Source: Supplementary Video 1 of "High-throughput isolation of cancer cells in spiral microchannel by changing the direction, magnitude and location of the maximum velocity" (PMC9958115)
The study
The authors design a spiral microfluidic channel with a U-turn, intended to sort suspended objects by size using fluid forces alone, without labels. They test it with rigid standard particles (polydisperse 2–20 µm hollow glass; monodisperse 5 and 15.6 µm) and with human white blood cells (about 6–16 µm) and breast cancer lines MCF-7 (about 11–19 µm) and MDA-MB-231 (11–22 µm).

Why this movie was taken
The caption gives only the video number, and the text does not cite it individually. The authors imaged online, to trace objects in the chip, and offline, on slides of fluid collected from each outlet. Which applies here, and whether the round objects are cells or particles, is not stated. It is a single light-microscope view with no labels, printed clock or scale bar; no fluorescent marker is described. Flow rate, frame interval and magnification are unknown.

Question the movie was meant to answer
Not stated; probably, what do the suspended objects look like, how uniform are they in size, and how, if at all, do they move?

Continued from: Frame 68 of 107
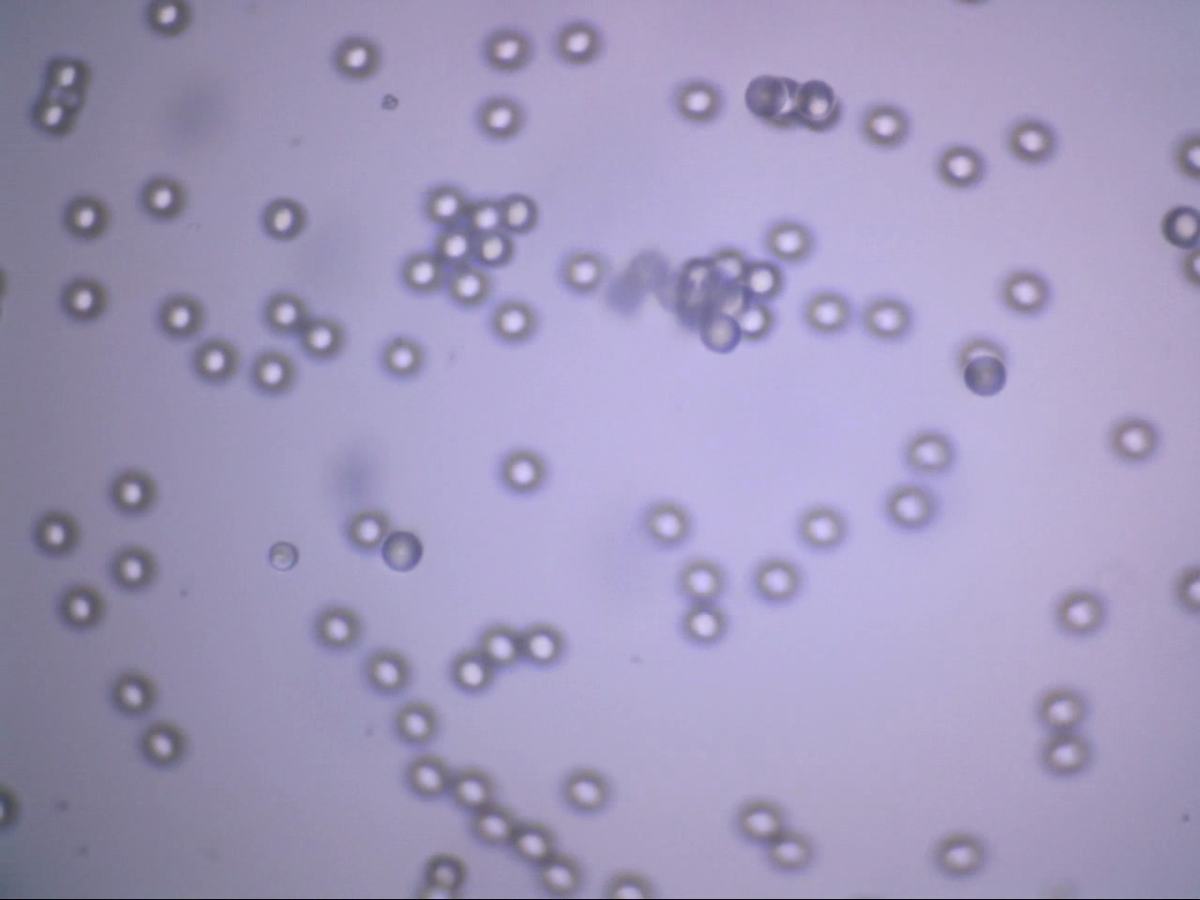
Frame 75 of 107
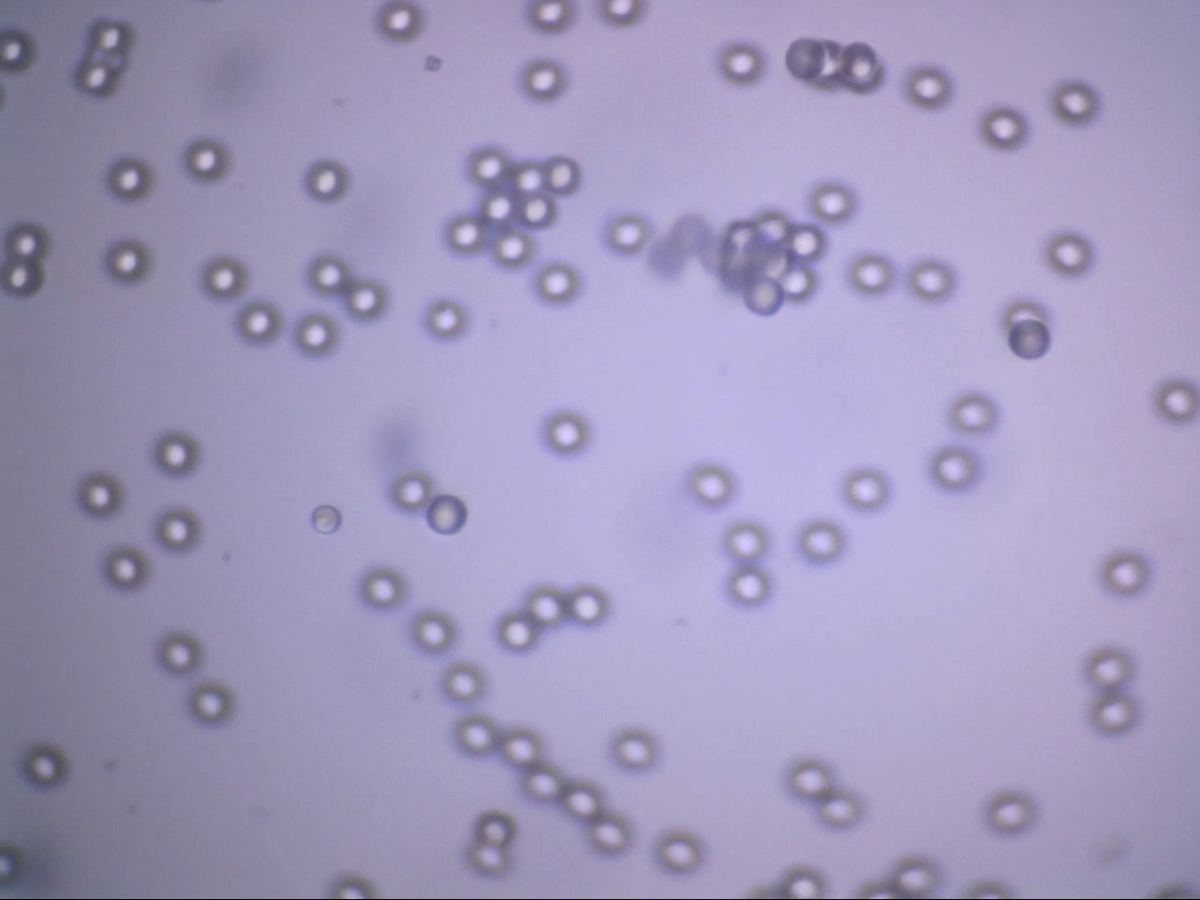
The suspension keeps its arrangement through another gentle push of the slide. The settled bodies shift slightly, nearly stop for a couple of frames, take a longer step, then slow again, covering about 1.4 diameters in all. The pale bodies next to the small body, over the right-hand sphere and at the dark pile's edge hold their offsets throughout, consistent with slow moves shearing the liquid too little to drag them. Deeply blurred bodies keep pace to within the uncertainty of their edges.

The small body and the pale body next to it are both crisp-edged, so their sizes can be compared fairly: the small one is about three-quarters as wide, and keeps that size and its faint internal texture. It is therefore probably a truly smaller body, not a focus effect. In a spiral channel, size differences can shift a body's path, but here both are carried equally, so no sorting appears. A small cell, fragment or off-size particle would all fit.

The same pale body now has a dark rim and a distinctly bright centre at an unchanged width, so it looks like a settled one. This strengthens the case that pale and bright bodies are one kind seen at different heights relative to focus.

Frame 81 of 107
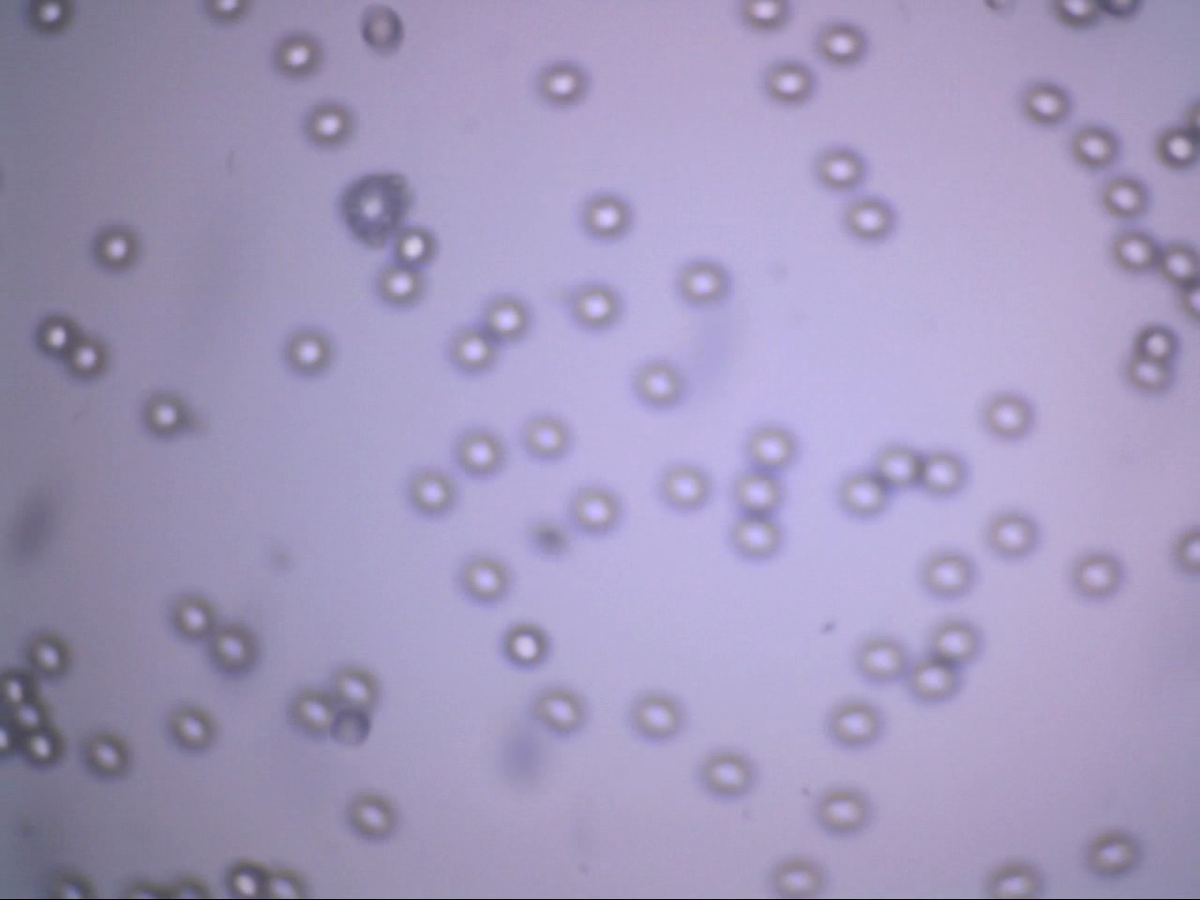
The suspension has been carried to a fresh area by the fastest slide push so far, about eighteen diameters in one frame, and its sudden stop leaves the loosely held bodies swinging past the settled layer. After a slight creep, the violent jump smears every sphere. The spheres nearer the lower part of the view then halt almost exactly. A pale body first lies ahead of a touching pair, on the side toward which the slide was travelling, then slides back across the pair by about one and a half diameters, ending below. A second pale body beside another sphere leaves the view, probably by the same slip. This strongly supports slip needing a stop from fast motion, and its backward direction points to recoil. Some deeply blurred bodies look drawn out while the settled spheres look round, so liquid at their depth may still be moving.

A larger, dark, granular body with an uneven rim now adjoins two spheres. Unlike the earlier mottled overlap, it looks like one object: a cell, a coated particle or a compact aggregate. The other spheres remain nearly uniform, which still favours monodisperse particles without excluding cells. Nothing sorts by size.

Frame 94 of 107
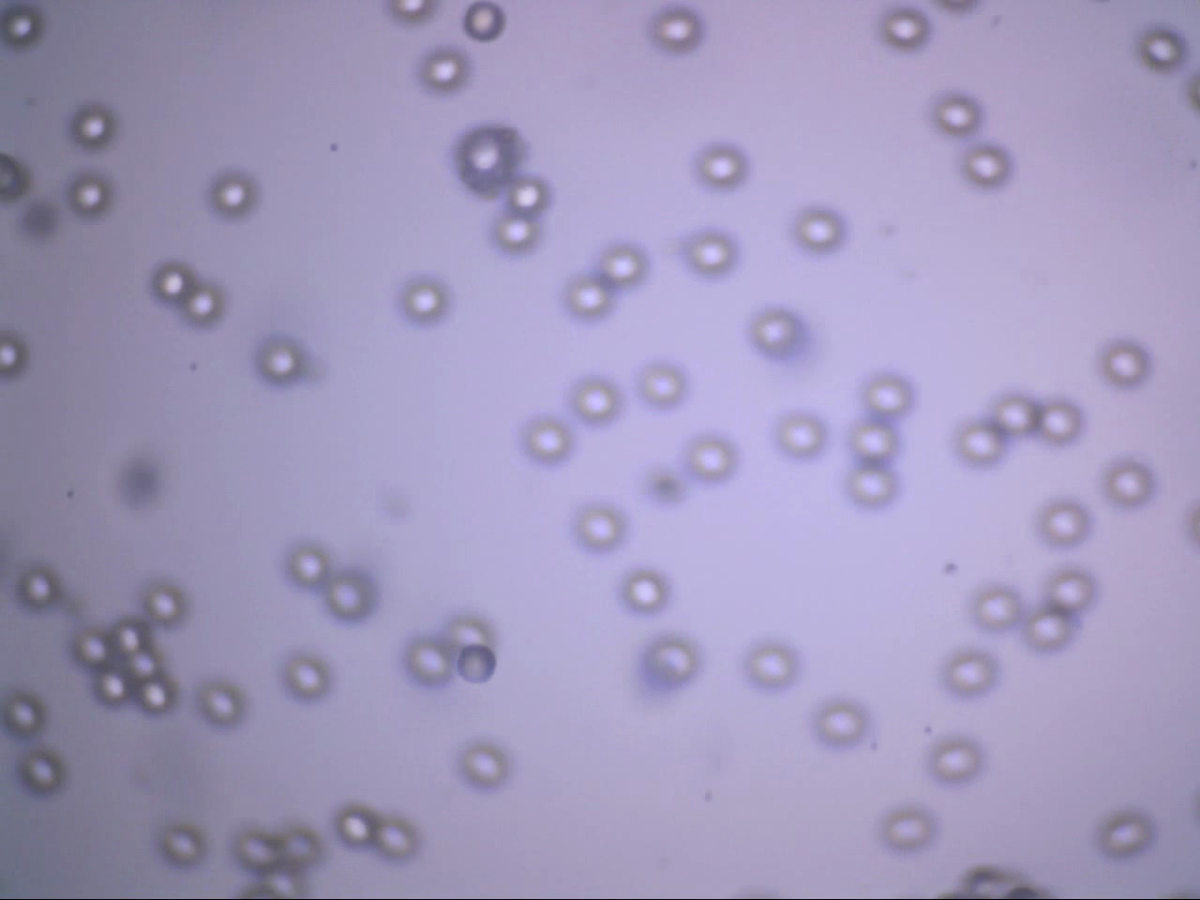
The loose bodies finish reacting to the hard stop, then the liquid goes quiet. At first, while the settled spheres drift only about half a diameter, a pale body near the granular one slides down about 1.3 diameters, changes from a smeared oval to a crisp ring, then rises again by about 0.4. A drawn-out, blurred body likewise drops well over a diameter toward a sphere and comes partly back. The pale body over the touching pair and a blurred one near it, already at their lowest, move up by about a third and three-quarters of a diameter. All four therefore follow one damped swing, forward, back and partly forward again; the upper rows, read earlier, catch it at an earlier phase. Liquid recoiling in the film would do this, whereas swimming would not end so abruptly in all of them.

Gentle stop-start pushes then carry everything about two and a half diameters with little further slip, again fitting the need for a fast stop. The pale body over the pair slowly gains a darker rim and brighter centre at the same width while settled spheres soften, so focus or height is changing, not the body. The granular body keeps its uneven outline and both sphere contacts, supporting a single object or firm cluster. Identity remains unresolved, and nothing sorts by size.

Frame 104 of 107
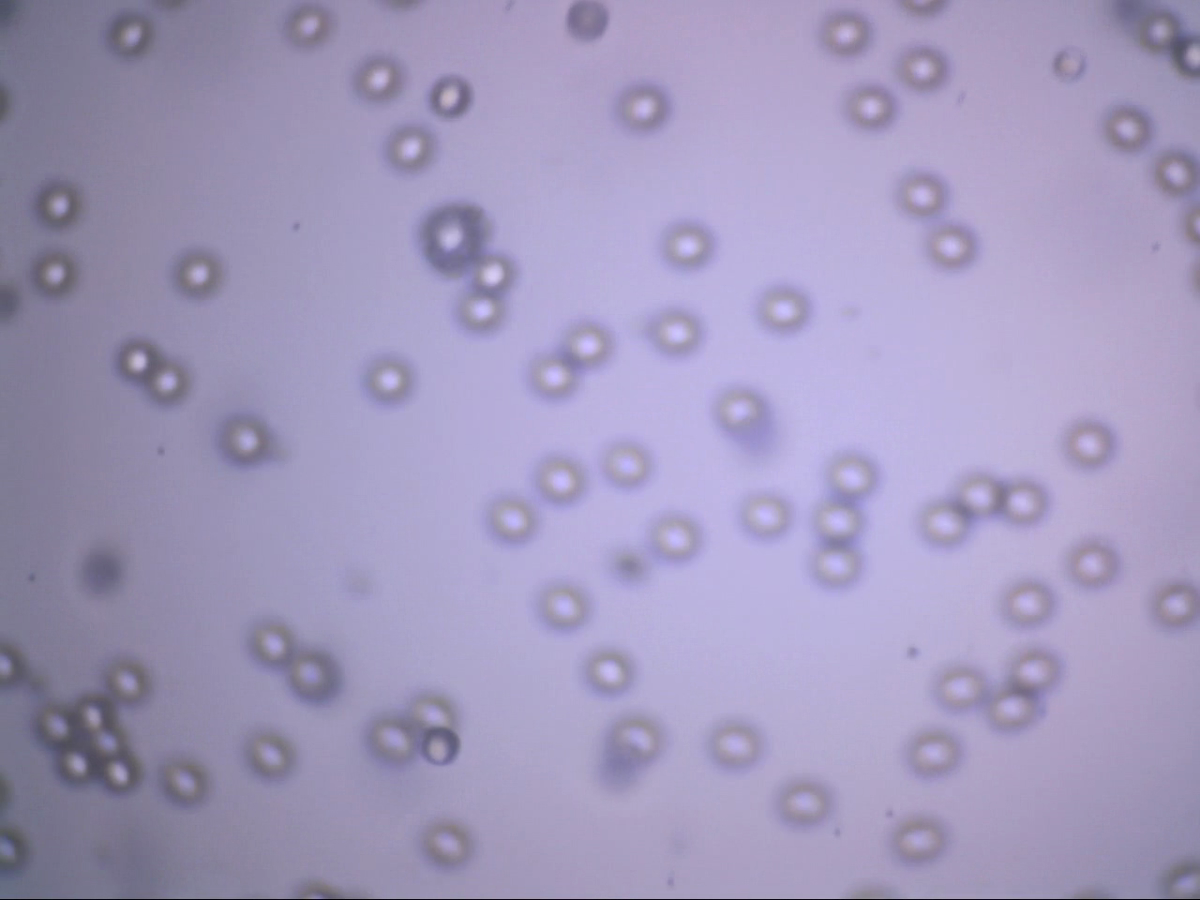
The loosely suspended bodies respond again to a slide push, much more weakly than at the hard stop, and this time the push is reversed. The slide finishes its usual course with about half a diameter, rests for five frames, then jerks back about two and a half diameters the opposite way over two frames and halts almost at once. The granular body, its two spheres and the chains keep formation throughout.

The blurred shadow beside the central sphere trails as the reversal begins, then swings ahead and ends slightly farther along. A blurred body on its own lags by a few hundredths of a diameter, overshoots by about a quarter at the stop, then returns almost to its place. The pale body over the touching pair overshoots by about an eighth and also returns. The overshoot now points the new way, so its direction follows the slide's. That is strong evidence for liquid moving out of step with the glass, not swimming, and the smaller excursion suggests slip is graded with the stop rather than all-or-none.

The reversal brings back into view the crisp, thin-rimmed body, about three-quarters as wide as other pale ones, that had left it earlier, so sizes are not strictly uniform. Cell or particle remains unresolved, with no size sorting.

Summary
The system is a suspension of mostly similar-sized round bodies, probably fluid on a slide rather than flow through the spiral channel. Most lie in one settled layer, singly or in pairs, chains and clumps. Others sit at different heights, more loosely held by the surrounding liquid. Frame numbers give the only timing.

From about frame 6 the bodies moved together in stop-start pushes, nearly all in one direction, most likely because the slide was moved. A reversed push of about two and a half diameters came at frames 100–102. Small, typical and large bodies travelled equally, so nothing was sorted by size. During gentle moves, such as frames 35–43 and 53–77, pale bodies kept their places. When faster moves stopped, around frames 10–11, 27–29 and 47–48, loose bodies ran ahead of their settled neighbours or swung back past them, some returning close to where they began. The clearest case was the hard stop at frames 80–83, where one slid back about one and a half diameters and then partly returned. After the reversed push the small overshoot pointed the new way. This pattern fits liquid briefly out of step with the glass. No body visibly swam, crawled, divided or changed shape.

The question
The movie partly answers the probable question. The bodies are round and refractile, mostly bright-centred within dark rims, and nearly one diameter: sharply focused single ones in frames 1–16 vary by only about 1–2%. Exceptions include a wide ring about 1.3 times as wide (27, 46), smaller thin-rimmed bodies (68, 104) and a large granular body (104). Their motion is shared transport plus brief, passive-looking slip (11, 28, 48, 81–83, 102), with no sign of self-propulsion. The uniformity argues against the polydisperse glass and favours monodisperse particles: test particles usually vary by less than 5%, whereas cells are naturally spread in size [PMC7570260]. A uniform cell population is not excluded. Without a scale bar, outlet label or channel wall, the movie shows neither identity, true size nor whether the chip had sorted this sample.

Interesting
1. Pale, thin-edged bodies slip while bright-centred ones hold. They may be the same bodies not yet settled, or a separate, less adhesive population. I favour height, with good confidence: pale bodies are one touching distance wide, like the settled ones, and two gradually gained dark rims and bright centres at constant width (53–77, 82–106). Slow focus change or sinking could both do this. Focus stacks and repeated stops after longer settling would separate them.

2. Contact is common, including a dozen-body clump (frames 27, 46) that persists through slide moves. Cells might be sticking together, or particles settling into contact; I am sure of the contact but not of adhesion. If clumps exist in flow, they could sort as larger objects. Gentle pipetting, anti-clumping additives and imaging inside the channel would help.

3. Size and texture outliers occur: small bodies about three-quarters the common width (frame 68) and a larger granular body (frame 104). They could be fragments, different cells, off-size particles or aggregates. I am fairly sure the sizes differ, but not what the bodies are. Calibrated sizing, nuclear staining and comparing outlets would tell.

